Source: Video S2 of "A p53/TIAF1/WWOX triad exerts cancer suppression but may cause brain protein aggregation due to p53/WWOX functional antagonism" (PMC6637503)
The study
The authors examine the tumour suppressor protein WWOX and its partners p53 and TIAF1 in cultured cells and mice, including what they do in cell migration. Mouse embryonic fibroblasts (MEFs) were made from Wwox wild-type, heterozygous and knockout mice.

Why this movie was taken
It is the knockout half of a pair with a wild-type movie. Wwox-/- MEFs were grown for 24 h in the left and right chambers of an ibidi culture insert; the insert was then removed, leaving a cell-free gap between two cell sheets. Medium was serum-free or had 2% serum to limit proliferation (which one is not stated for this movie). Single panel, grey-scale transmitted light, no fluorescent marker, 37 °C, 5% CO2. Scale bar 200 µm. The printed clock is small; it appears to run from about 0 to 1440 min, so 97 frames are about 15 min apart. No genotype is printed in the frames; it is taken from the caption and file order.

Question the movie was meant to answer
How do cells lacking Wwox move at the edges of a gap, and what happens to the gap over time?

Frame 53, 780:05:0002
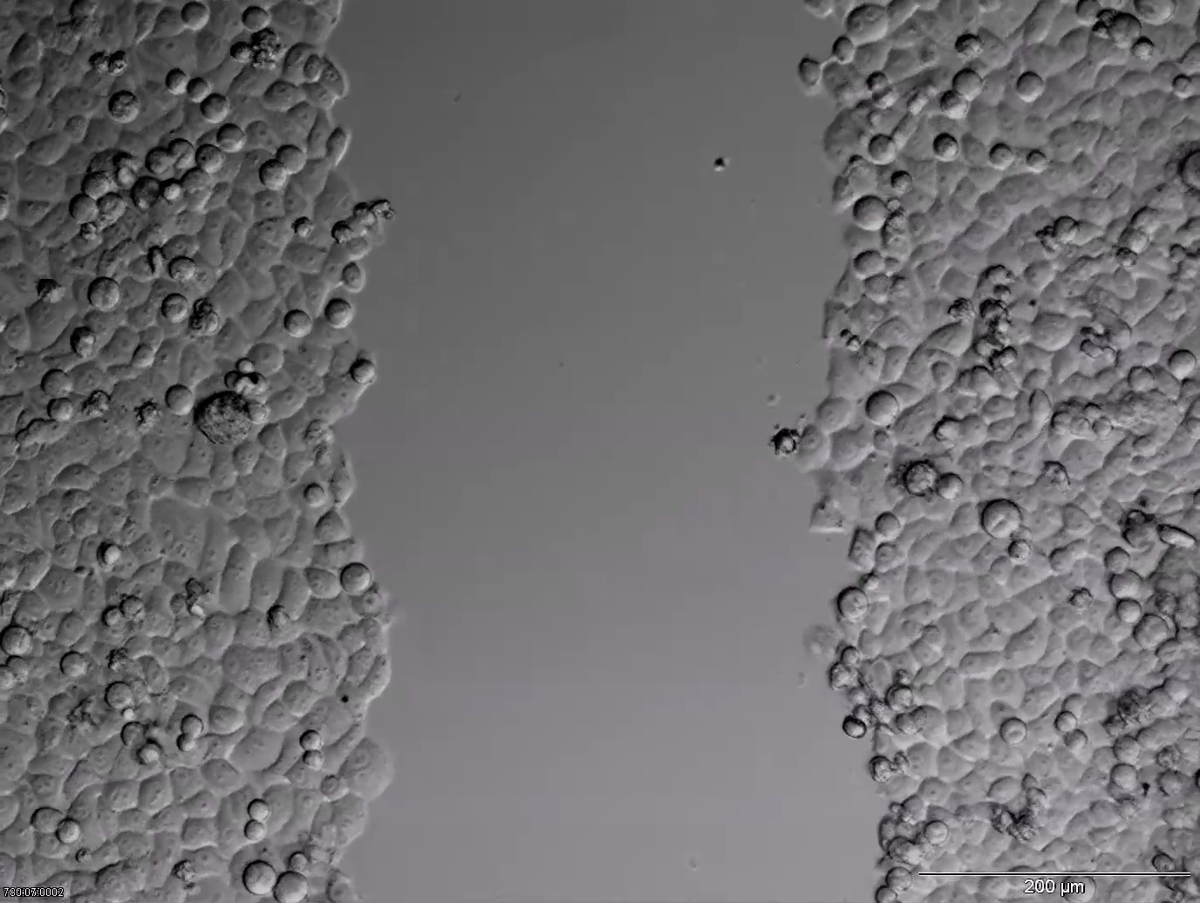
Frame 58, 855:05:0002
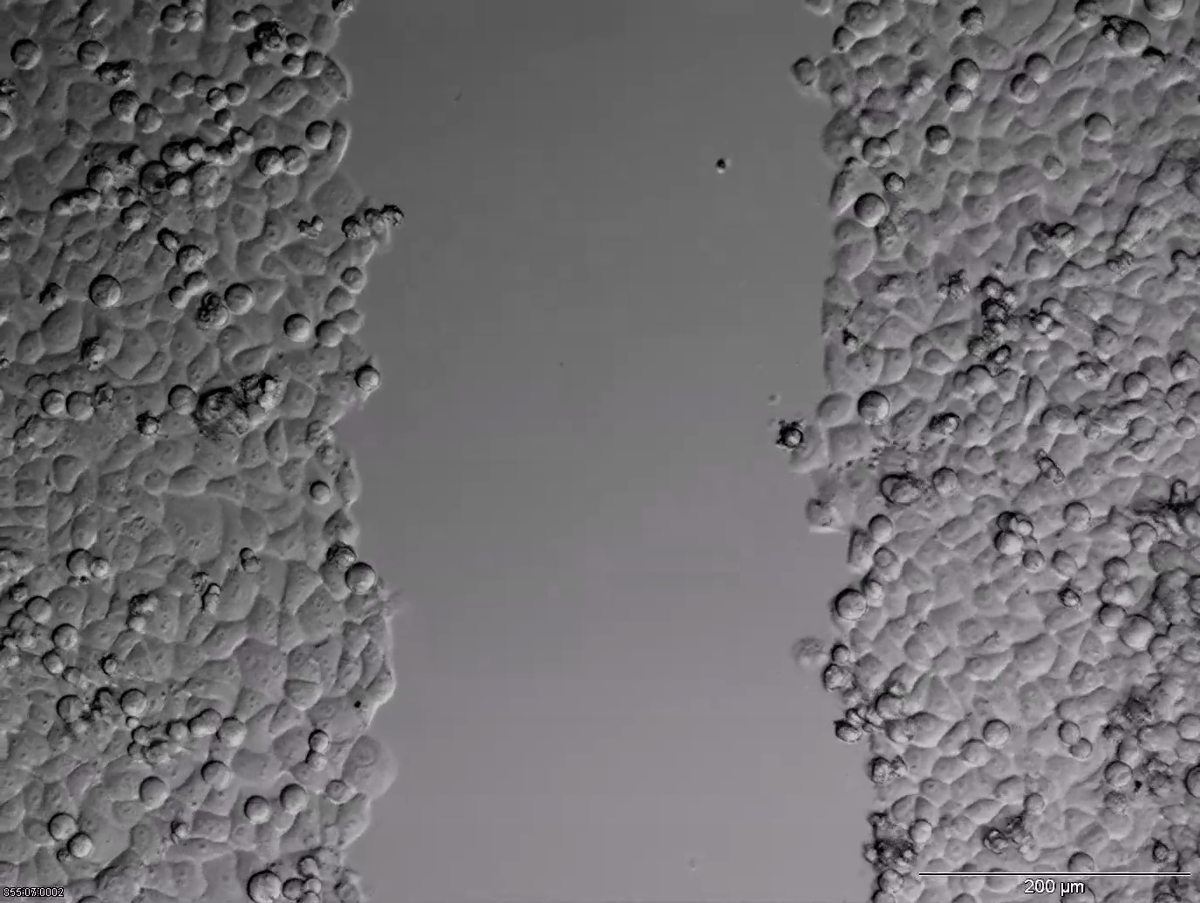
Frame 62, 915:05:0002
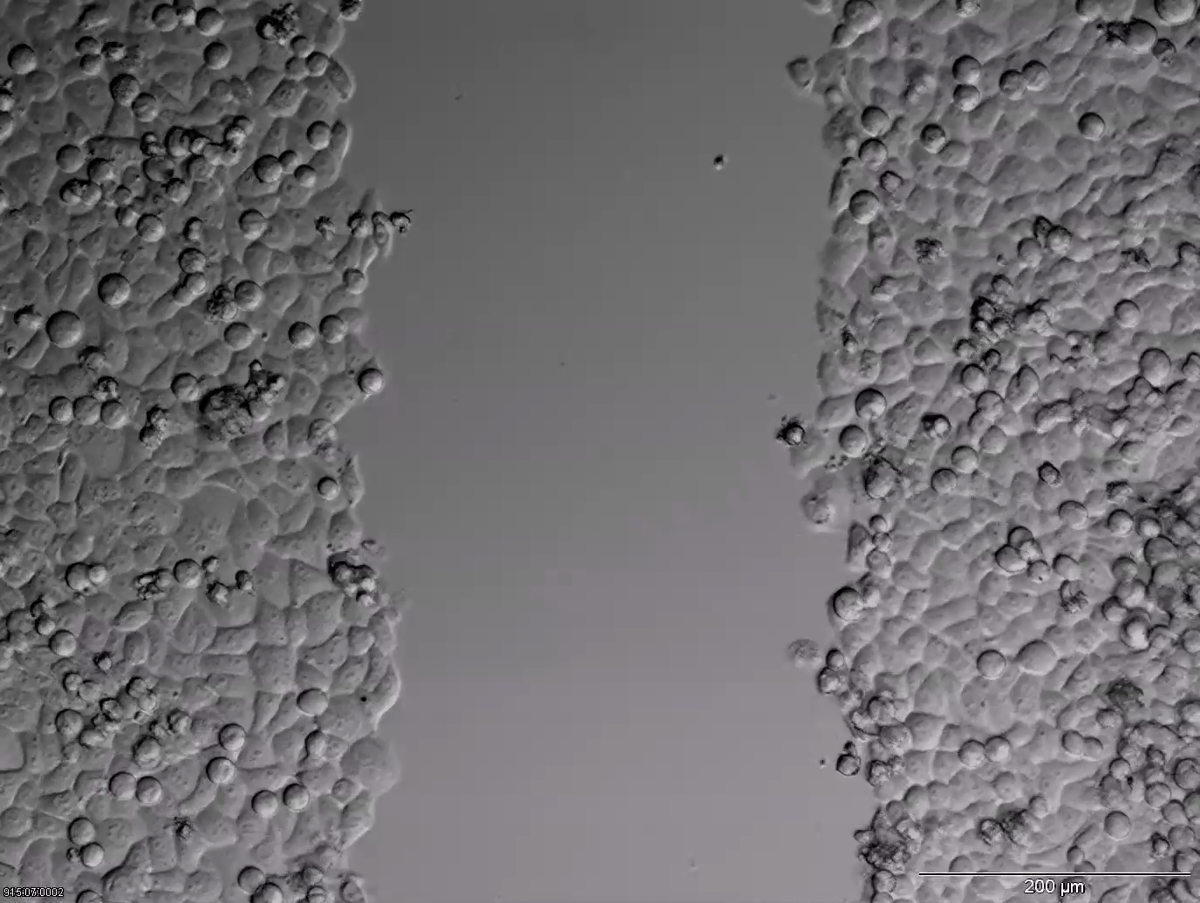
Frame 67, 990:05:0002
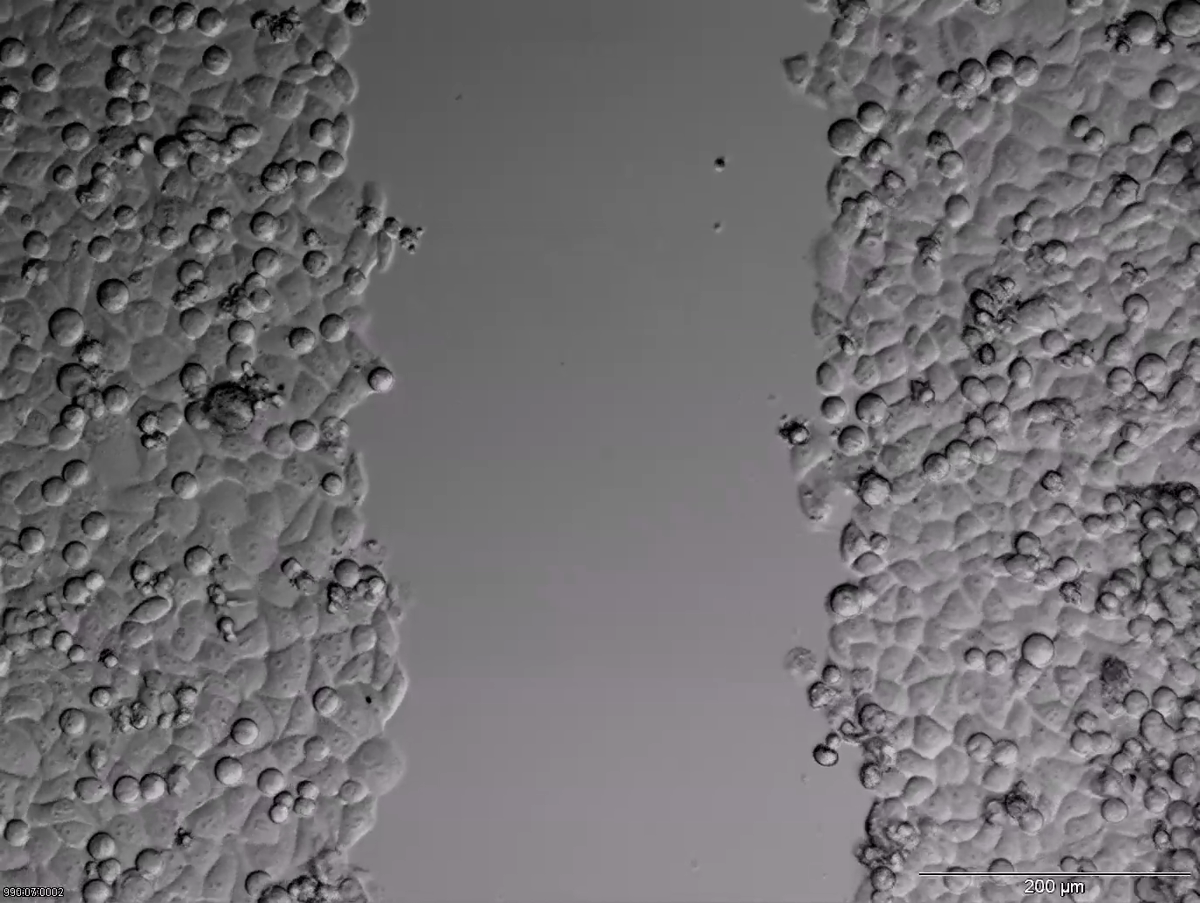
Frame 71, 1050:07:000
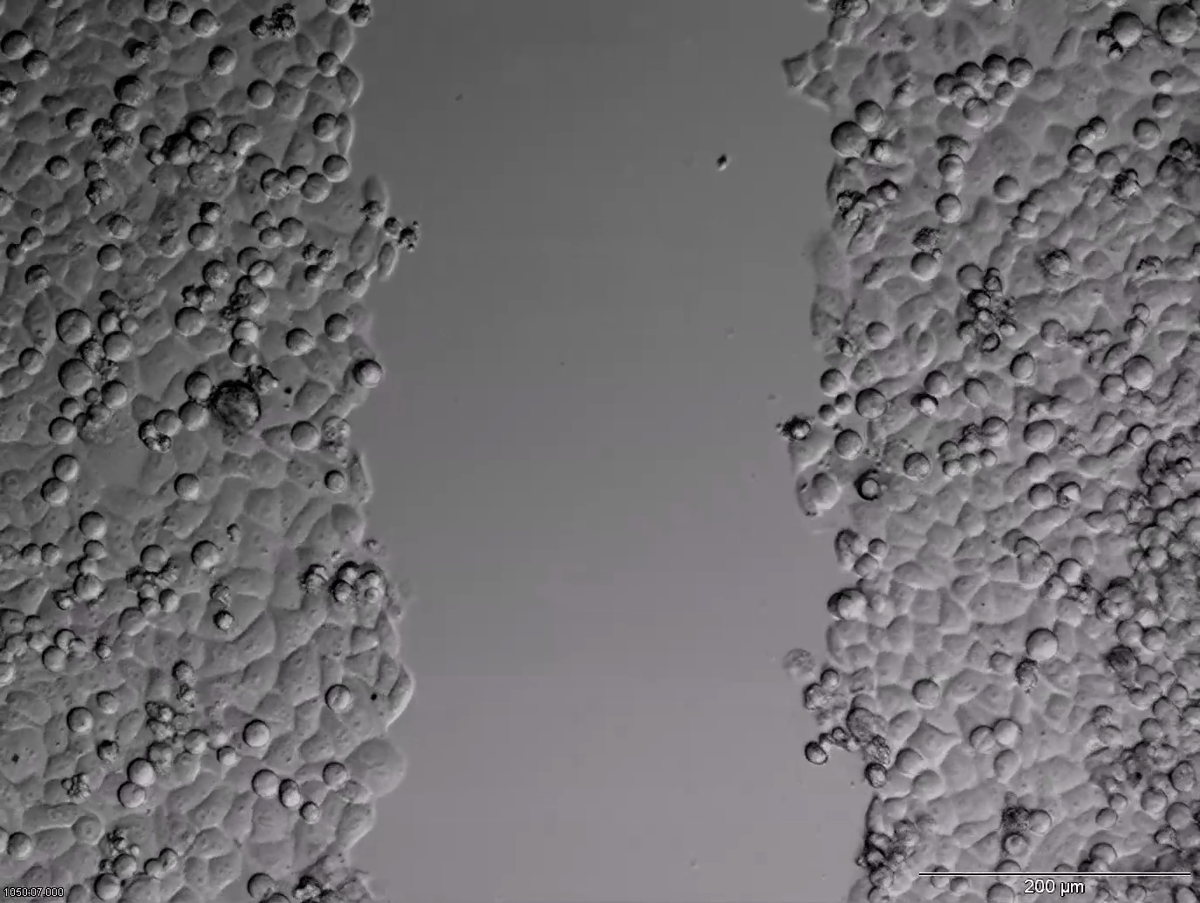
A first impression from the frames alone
Round cells build up while the flat layer stays nearly continuous. Seen: round cells become far more numerous from about frame 50, many in pairs, rows and clusters, yet no large holes open in the flat layer. Simple detachment should leave gaps unless neighbours spread to fill them. Inference: daughters may be placed above the layer and fail to re-enter it, or cells may be squeezed out alive by crowding while neighbours seal the site. Known: crowding can extrude live cells in epithelia. Notes mention a persistent flat layer but do not settle where the round cells come from.

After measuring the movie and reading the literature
Round cells pile up as flat layer thins
Round objects increase about 2.5-fold on the Wwox-knockout fibroblast sheets in one movie while the flat layer grows sparser but stays closed; some of the large round cells (17 of 40 followed) are flat cells that rounded up in place, as in division, but where most of the smaller ones come from is untested.

What was not tested comes first. There is no nuclear marker, no height information and no viability test, and the small round objects that make up most of the rise were not traced. There is one movie per genotype.

The first reader's observation holds. Round objects rise from 129 to 380 between frames 22 and 97, or 393 to 991 per mm2; large smooth spheres rise from 51 to 115. So about a quarter of the rise is large spheres and three quarters is small or granular objects, some of them repeat hits on clumps. Brightness and sharpness show no jump. Gap-smooth patches are present at frames 5 and 20 and absent in five sampled frames from 35 to 97; gaps under clusters would be missed.

Where do they come from? In 40 randomly drawn knockout track starts, 17 show a flat cell becoming a smooth ball in place (8 of 12, 5 of 14, 4 of 14). About 11 of those 17 then split, and some show a bar like a metaphase plate. Clear cases stay round about 2.75-4.5 h. That supports mitotic rounding with slow exit for these cells. It does not cover the other 23 starts, which were already round, granular, debris or unclear; two early ones went straight from flat to granular. Some daughters stay round for hours, others flatten. I put mitosis and its products at about even odds as the main source overall, and death and debris at about 30%.

The flat layer does not stay intact in number. An unblinded hand count gives about 24-27 flat cells per window at frame 20 and 10-14 at frame 97 in three windows. Falling density argues against crowding as the driver. The remaining cells are larger, so spreading probably keeps the layer closed; hidden cells limit this.

The wild-type movie stays at 329-388 round objects per mm2 over frames 4-88 and reaches 472 at 48 h. Yet its spheres last as long: 7 of 14 starts round up in place and 4 of those 7 are still round at the end of the strip. Slow rounding is therefore not a knockout trait, and density, serum and imaging stress are uncontrolled.

The source calls round wild-type cells metaphase (Fig. 1a) and reports faster knockout growth (Fig. 2a-b); I found no report of the build-up there or in Fig. S1. Papers on Wwox-/- MEF genome instability and starvation death, in passages read, do not describe it. What is left is a small new case of known mitotic rounding and cell loss.

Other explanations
(1) Death or starvation rounding and debris as the main source of the build-up, about 30%: small or granular objects are about 75% of the rise, and in the strips some flat cells turn granular directly and some spheres break up. Against: about 11 of 17 traced large spheres split. A later paper finds starvation kills Wwox+/+ more than Wwox-/- MEFs, which does not predict a knockout-specific rise. (2) Live extrusion of interphase cells by crowding, about 10%: against it, flat density falls (about 25 to about 12 per window) and sheets expand from 0.308 to 0.383 mm2; without z or nuclei it is not excluded. (3) Settled floating cells or clumps, about 10%: granular clumps drift and pile up; 23 of 40 starts lack a clean flat precursor. (4) Daughters left above the layer that never re-enter: seen to stay round for hours in single late pairs, but others flatten in both genotypes; no rate measured. (5) Imaging or culture stress slowing mitosis in both genotypes is a possible cause of the long rounding, not an alternative origin: light prolongs mitosis in RPE1 cells, but only from about 20 to 29 min.

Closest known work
Nearest opened: the source PMC6637503: same cells, round cells named as metaphase; left as new are only the time course of the build-up, the hours-long rounding and the thinning but closed layer. PMC10613160 (passages opened): Wwox-/- MEFs escape senescence and show genome instability; passages matched on mitosis words showed no live timing of mitosis or round-cell build-up. PMC12897155 (passages opened): serum deprivation kills Wwox+/+ MEFs more than Wwox-/-; death, not build-up on a sheet. PMC10620154 (passages opened): light prolongs mitosis; human cells, minutes not hours. Abstract openings only, not read: PMC6224566 (Src-transformed cells use mitosis to extrude, zebrafish), PMC10104879 (mitotic adhesion), PMC4044692 (stress and mitotic arrest), PMC8211909 (migration of WWOX-deficient cells).

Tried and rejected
Withdrawn from my first report: that the round cells are mostly stalled dividers. Pooling all three knockout strips gives 17 of 40, not the 8 of 12 quoted alone, and large spheres are only about 25% of the rise. Also withdrawn: that more cells enter mitosis with time (track starts include clutter), and that the fall in flat cells balances the gain of round ones: about 680 to 410 flat against +251 round looks equal, but divisions, debris, repeat hits on clumps and hidden flat cells make it no conservation test. Rejected: knockout-specific slow mitosis (tracked dwell 4.6 h in wild type, 4 of 7 clean wild-type spheres still round at strip end) and dwell lengthening with time. First detector thresholds were too lax and were tightened; one run returned nothing. Sampling track ends mixed in debris and gave no daughter-flattening rate. Apparent three-way splits in wild type not counted.

